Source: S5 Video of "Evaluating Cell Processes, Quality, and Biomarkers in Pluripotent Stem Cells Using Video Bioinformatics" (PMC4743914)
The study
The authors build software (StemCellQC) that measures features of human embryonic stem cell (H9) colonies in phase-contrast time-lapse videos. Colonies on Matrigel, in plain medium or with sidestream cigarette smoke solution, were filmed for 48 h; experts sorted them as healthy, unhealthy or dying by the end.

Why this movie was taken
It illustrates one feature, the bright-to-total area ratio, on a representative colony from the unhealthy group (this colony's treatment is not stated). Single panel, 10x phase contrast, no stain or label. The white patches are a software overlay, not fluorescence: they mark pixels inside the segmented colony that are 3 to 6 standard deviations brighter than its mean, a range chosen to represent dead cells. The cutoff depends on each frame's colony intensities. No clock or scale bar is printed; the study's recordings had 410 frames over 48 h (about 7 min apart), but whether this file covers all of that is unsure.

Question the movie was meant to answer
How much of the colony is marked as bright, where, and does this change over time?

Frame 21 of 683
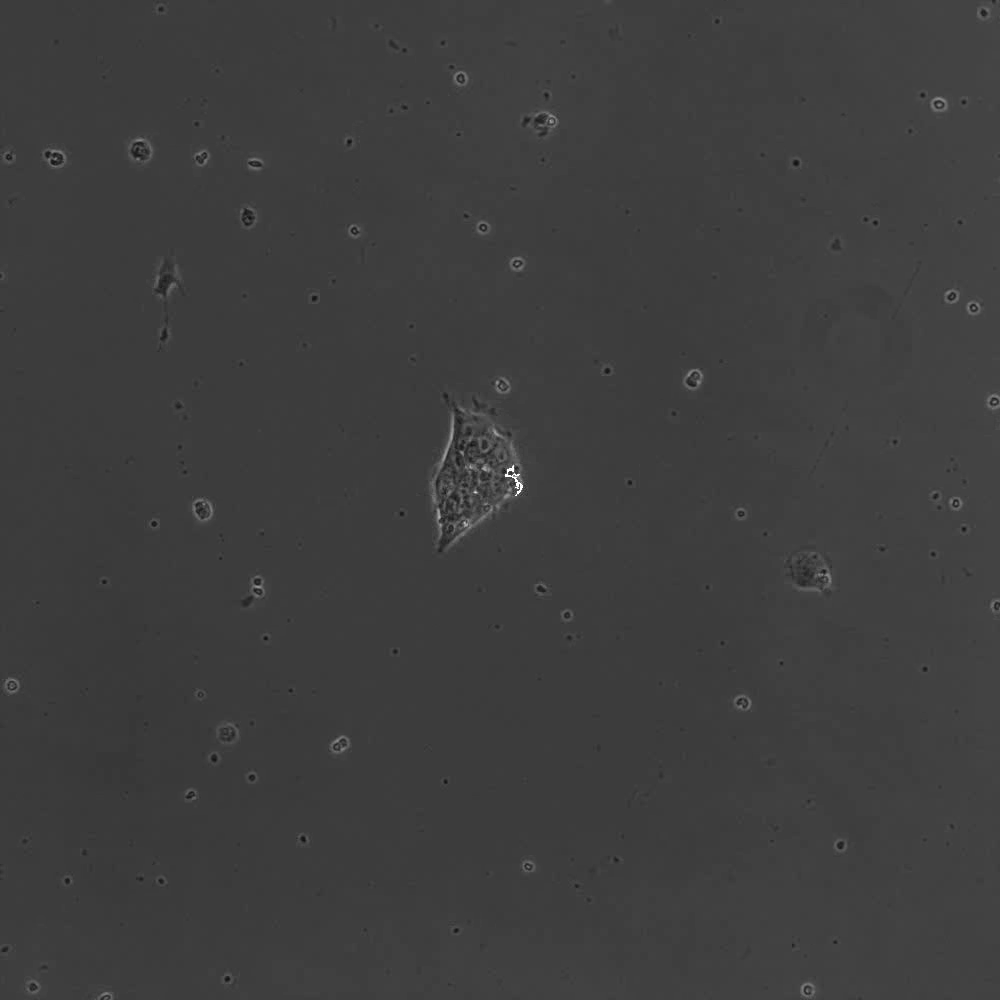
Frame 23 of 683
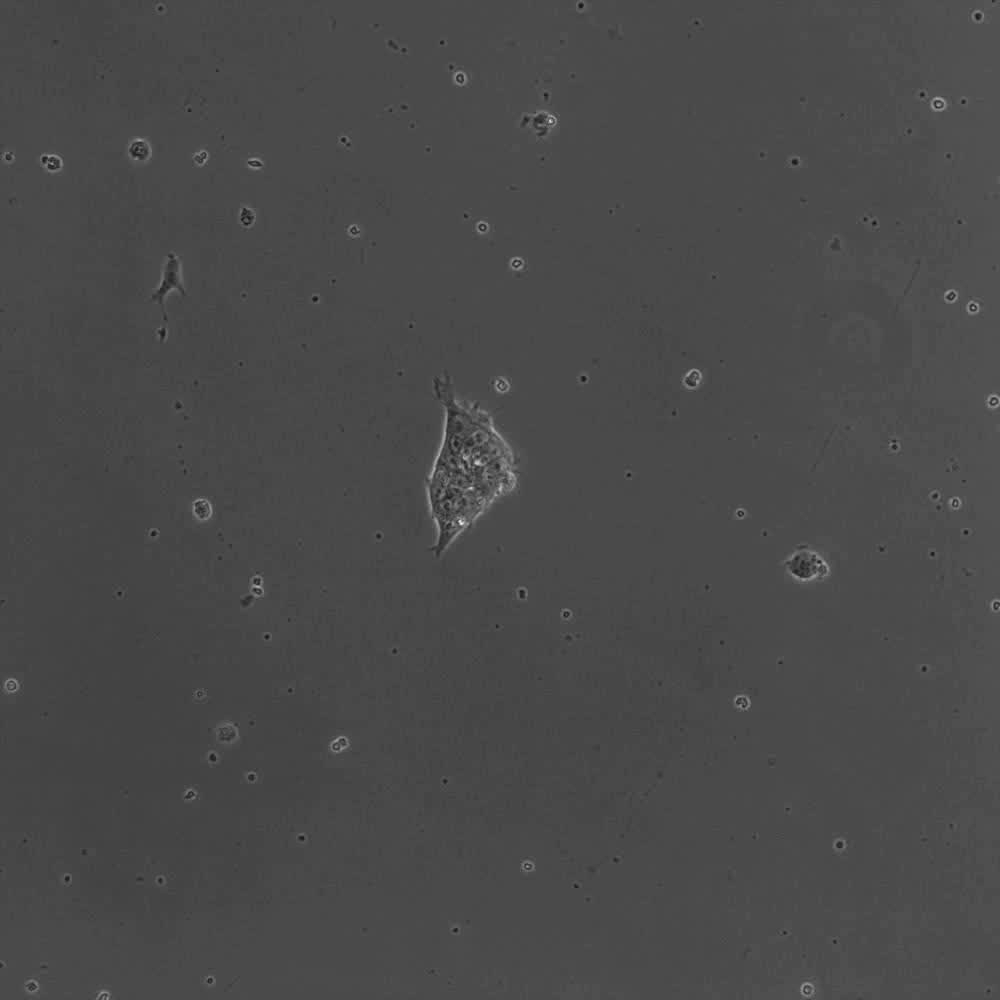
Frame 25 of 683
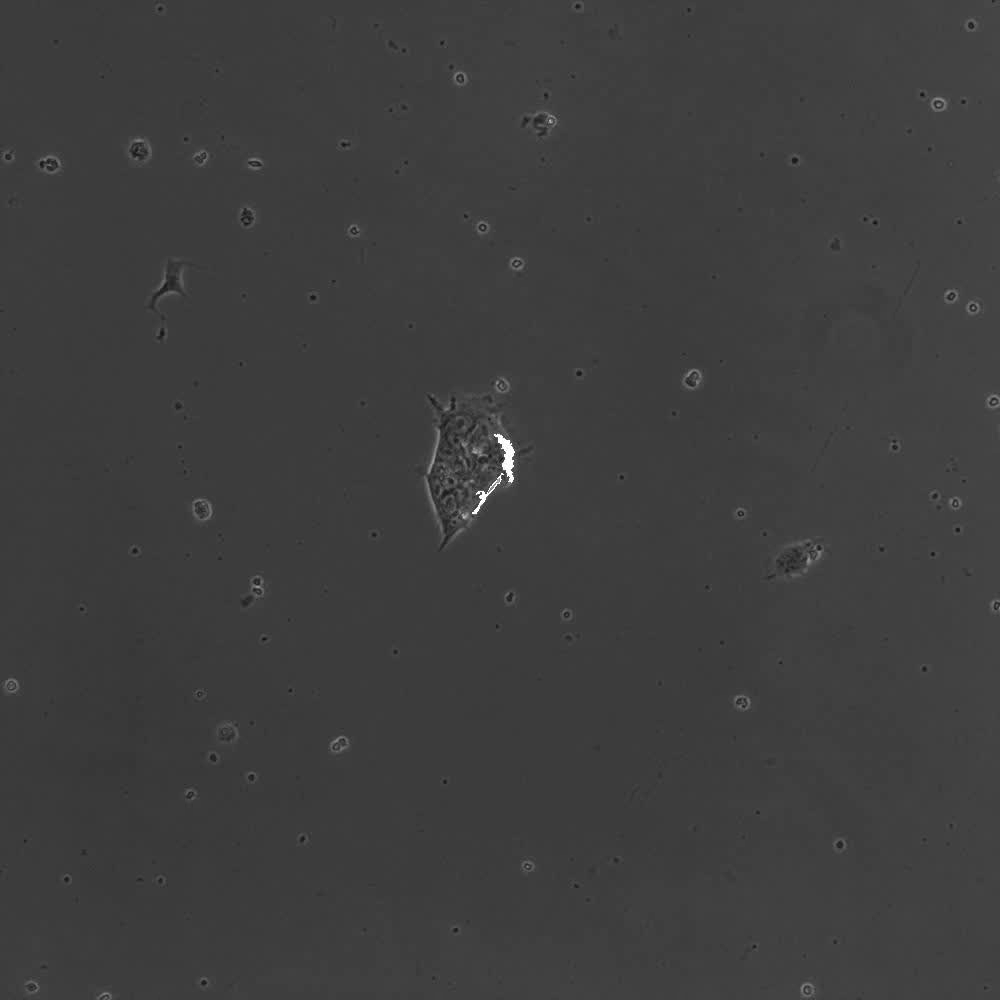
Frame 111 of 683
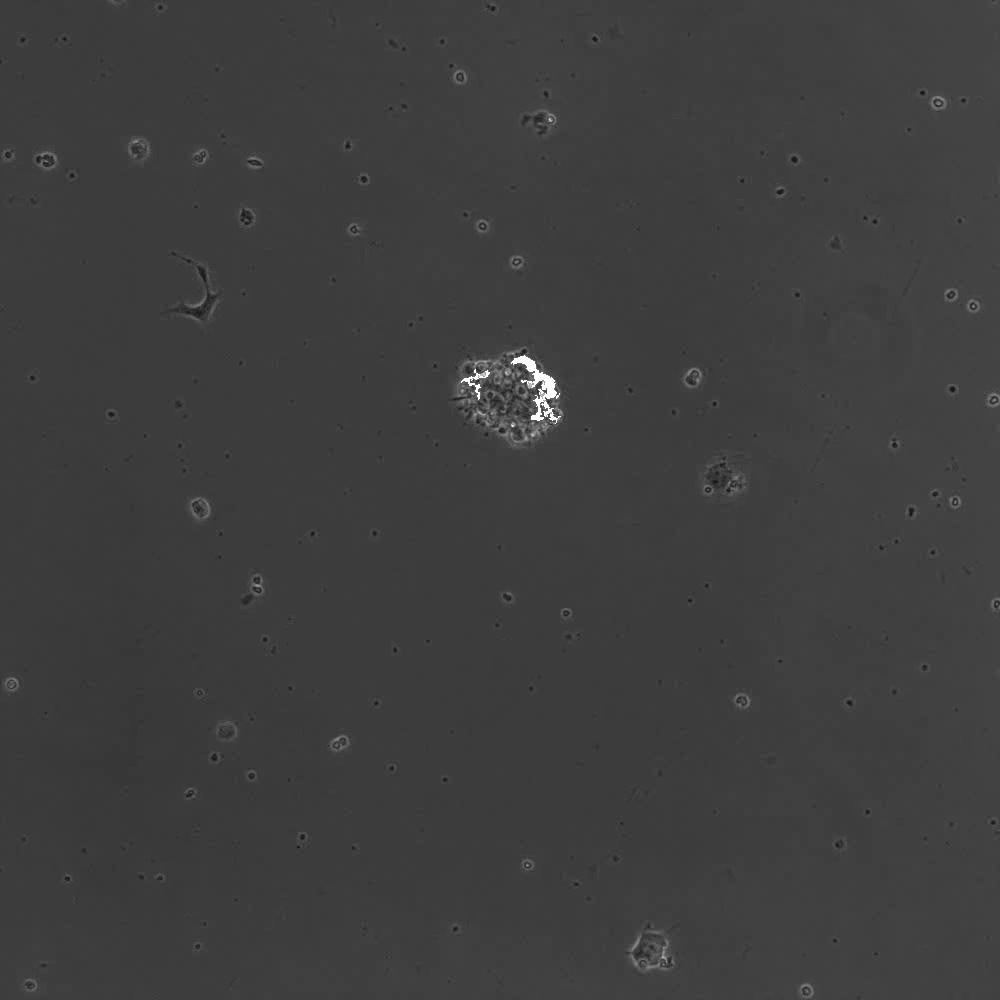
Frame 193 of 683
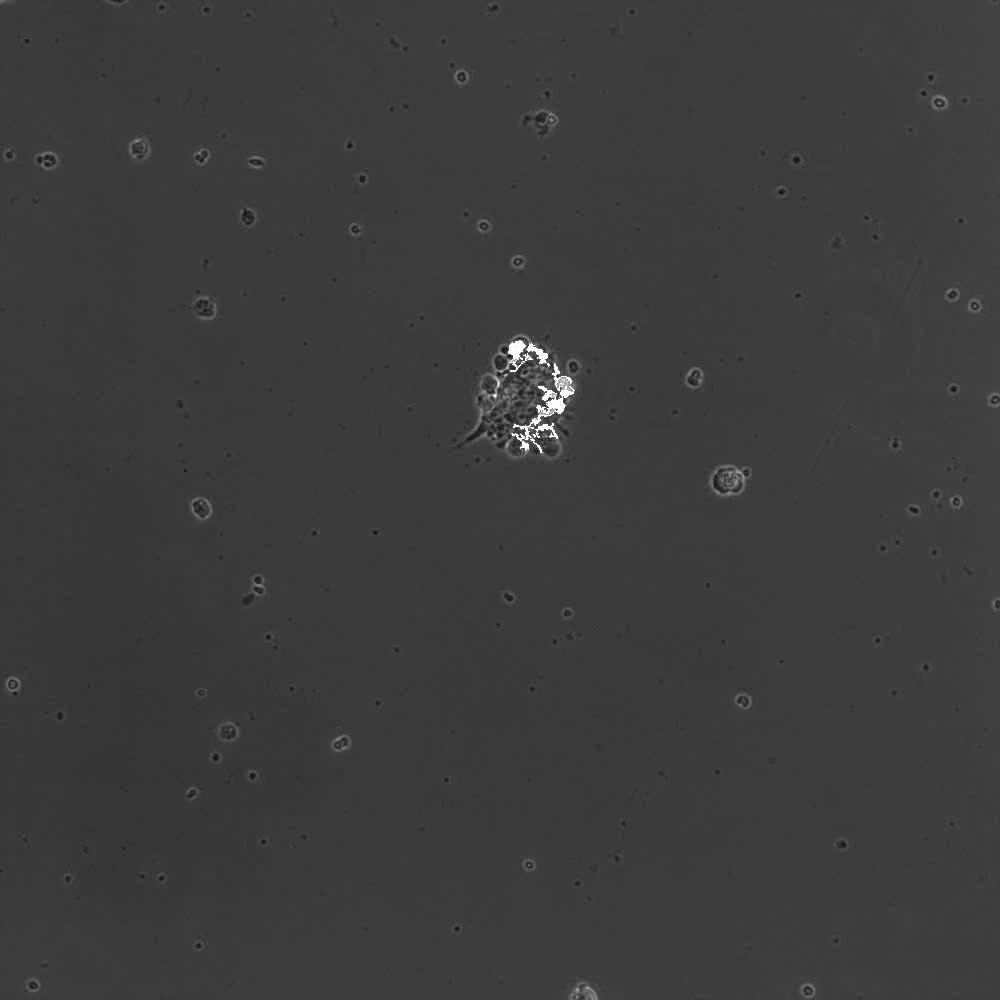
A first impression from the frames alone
The colony moves by repeated stretch-and-recoil cycles, possibly with a rough rhythm. Frames: the colony is elongated near 20-25, 156, 293-312, 410-429, 507-511 and 624-653, and more compact near 59, 209-241, 371, 488, 567-577 and 683. Elongated states are about 80-150 frames apart. Larger net displacement comes after about 293, when ends extend, one yields and the body draws forward. Inference: protrusion stretches the joined sheet, actomyosin tension builds, and the weaker adhesion fails, giving an inchworm-like collective gait. A stick-slip process of this kind could have a preferred interval without any clock. Sparse sampling may create an apparent rhythm.

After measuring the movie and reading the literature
Stem-cell colony stretches and shortens, without rhythm
One small human embryonic stem cell colony stretched out and shortened three times in two days, at irregular times, and only one of the three cycles clearly looked like an inchworm step.

What speaks against the finding comes first. The suggested rhythm is not supported, an inchworm-type step is clear in only one of three cycles of one colony, and the mechanism was not tested.

The colony does lengthen and shorten. Segmenting every decoded frame gives three elongated states, at frames 325, 421 and 633, with compact states at 373 and 557 between them, stable across three segmentation settings. Debris stays within about 2 px, so the stage is not moving. About 397 distinct images match the paper's 410 frames over 48 h, making one file frame about 4.2 minutes (inference).

The intervals are about 7 and 15 hours. The autocorrelation peak of 0.05 is what slow random shape change produces (p 0.49-0.75), also after frame 241. The test would catch a strong regular cycle in 91% of trials but a loose one in 45%, so a sloppy interval remains possible. Frame 156, listed as elongated, is not.

The ends tell three different stories. In the first cycle the front advances while the rear holds; then the rear comes forward about 100 px in about an hour while the front holds. In the second, a long leading protrusion is lost and both ends recoil; in the third the front advances almost continuously and a tail is released late. Speed is weakly related to shortening (r 0.31-0.33), partly by geometry, and not to lengthening (r 0.03). Net displacement is larger after frame 293 (325 against 85 px), but the fastest 50 frames are the first (104 px), during what the paper calls transfer-related contraction.

The other movies give little replication. Three of their four abrupt shortenings fall at about 5-9 h, in or near that contraction. The fourth, in healthy S3, is inflated by debris joined to the outline, although a thin protrusion does withdraw. The speed-shortening link is absent in S4. No other unhealthy colony was available to me as a raw movie.

The paper reports contraction, centroid motion and group-mean size, and plots single colonies only as displacement against area. Its feature definitions include major axis and eccentricity, without time courses. I found no cycle analysis.

Best account: ordinary adhesion-limited crawling of a cohesive cell group, with irregular release of whichever end gives way. Tension and adhesion failure are inferred; cell death and shedding may contribute. The nearest outside work opened concerns single amoebae and single hESCs or pairs.

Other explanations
1. Stick-slip gait with a preferred interval, about 7%. For: three maxima, one textbook step. Against: two intervals of 96 and 212 frames, red-noise autocorrelation, different mechanics per cycle. Not excluded: power is 45% at 20% jitter.
2. Shape change driven mainly by death, shedding and regrowth, about 13%. For: blebs line one side and bright bodies are shed. Against: end shifts of about 85-100 px in about 1 h look like retraction. Not separable with these images.
3. Flash, drift, overlay or segmentation artefact, about 5%. For: attached blebs enter the masks, and debris did inflate one S3 event. Against: main-movie cycles visible by eye, stable across settings, fixed debris.
4. For the early part only: handling contraction. The paper ascribes the first roughly 8 h of contraction to temperature/CO2 change. Frames 23-61 shorten 26% and move 61 px and should not count as a gait cycle.

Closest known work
Nearest opened: PMC4743914 (source): same colonies, contraction, centroid motion and elongated/rounder outlines; left over here are the per-colony shape cycle, end tracking and the negative rhythm test.
PMC2581918 (opened, passages): single Dictyostelium cells; shape autocorrelation finds elongation, rotation and 2.5-3.5 min oscillation in about 70% of cells. Same kind of test; differs in organism and scale, and finds order where I find none significant.
PMC5428844 (opened, passages): single hESCs and pairs move as a random walk for at least 7 h. Same cell type, no multicellular stretch-recoil.
Abstract only: PMC4110749 (hESC colony formation), PMC10064534 (hiPSC colony-edge actomyosin), PMC6863396 (rear retraction by RhoA-ROCK), PMC8786814 (theory of cohesive clusters). Front extension with sudden tail release in crawling cells is established knowledge, recalled and not checked here.

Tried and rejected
Rhythm (autocorrelation, spectrum; whole movie and from frame 241): not supported, power stated. Drift, flash, duplicate frames, segmentation settings: do not explain the main cycles. Speed vs lengthening: absent. Frame 156 as elongated: rejected. My first claim that abrupt shortening repeats in 3 of 3 movies: withdrawn, because three of four events fall at about 5-9 h and the fourth is inflated by debris. Not run: end tracking in other movies, more colonies, inhibitors. Early scripts failed on memory or gave no output. Several literature searches gave mostly irrelevant hits.

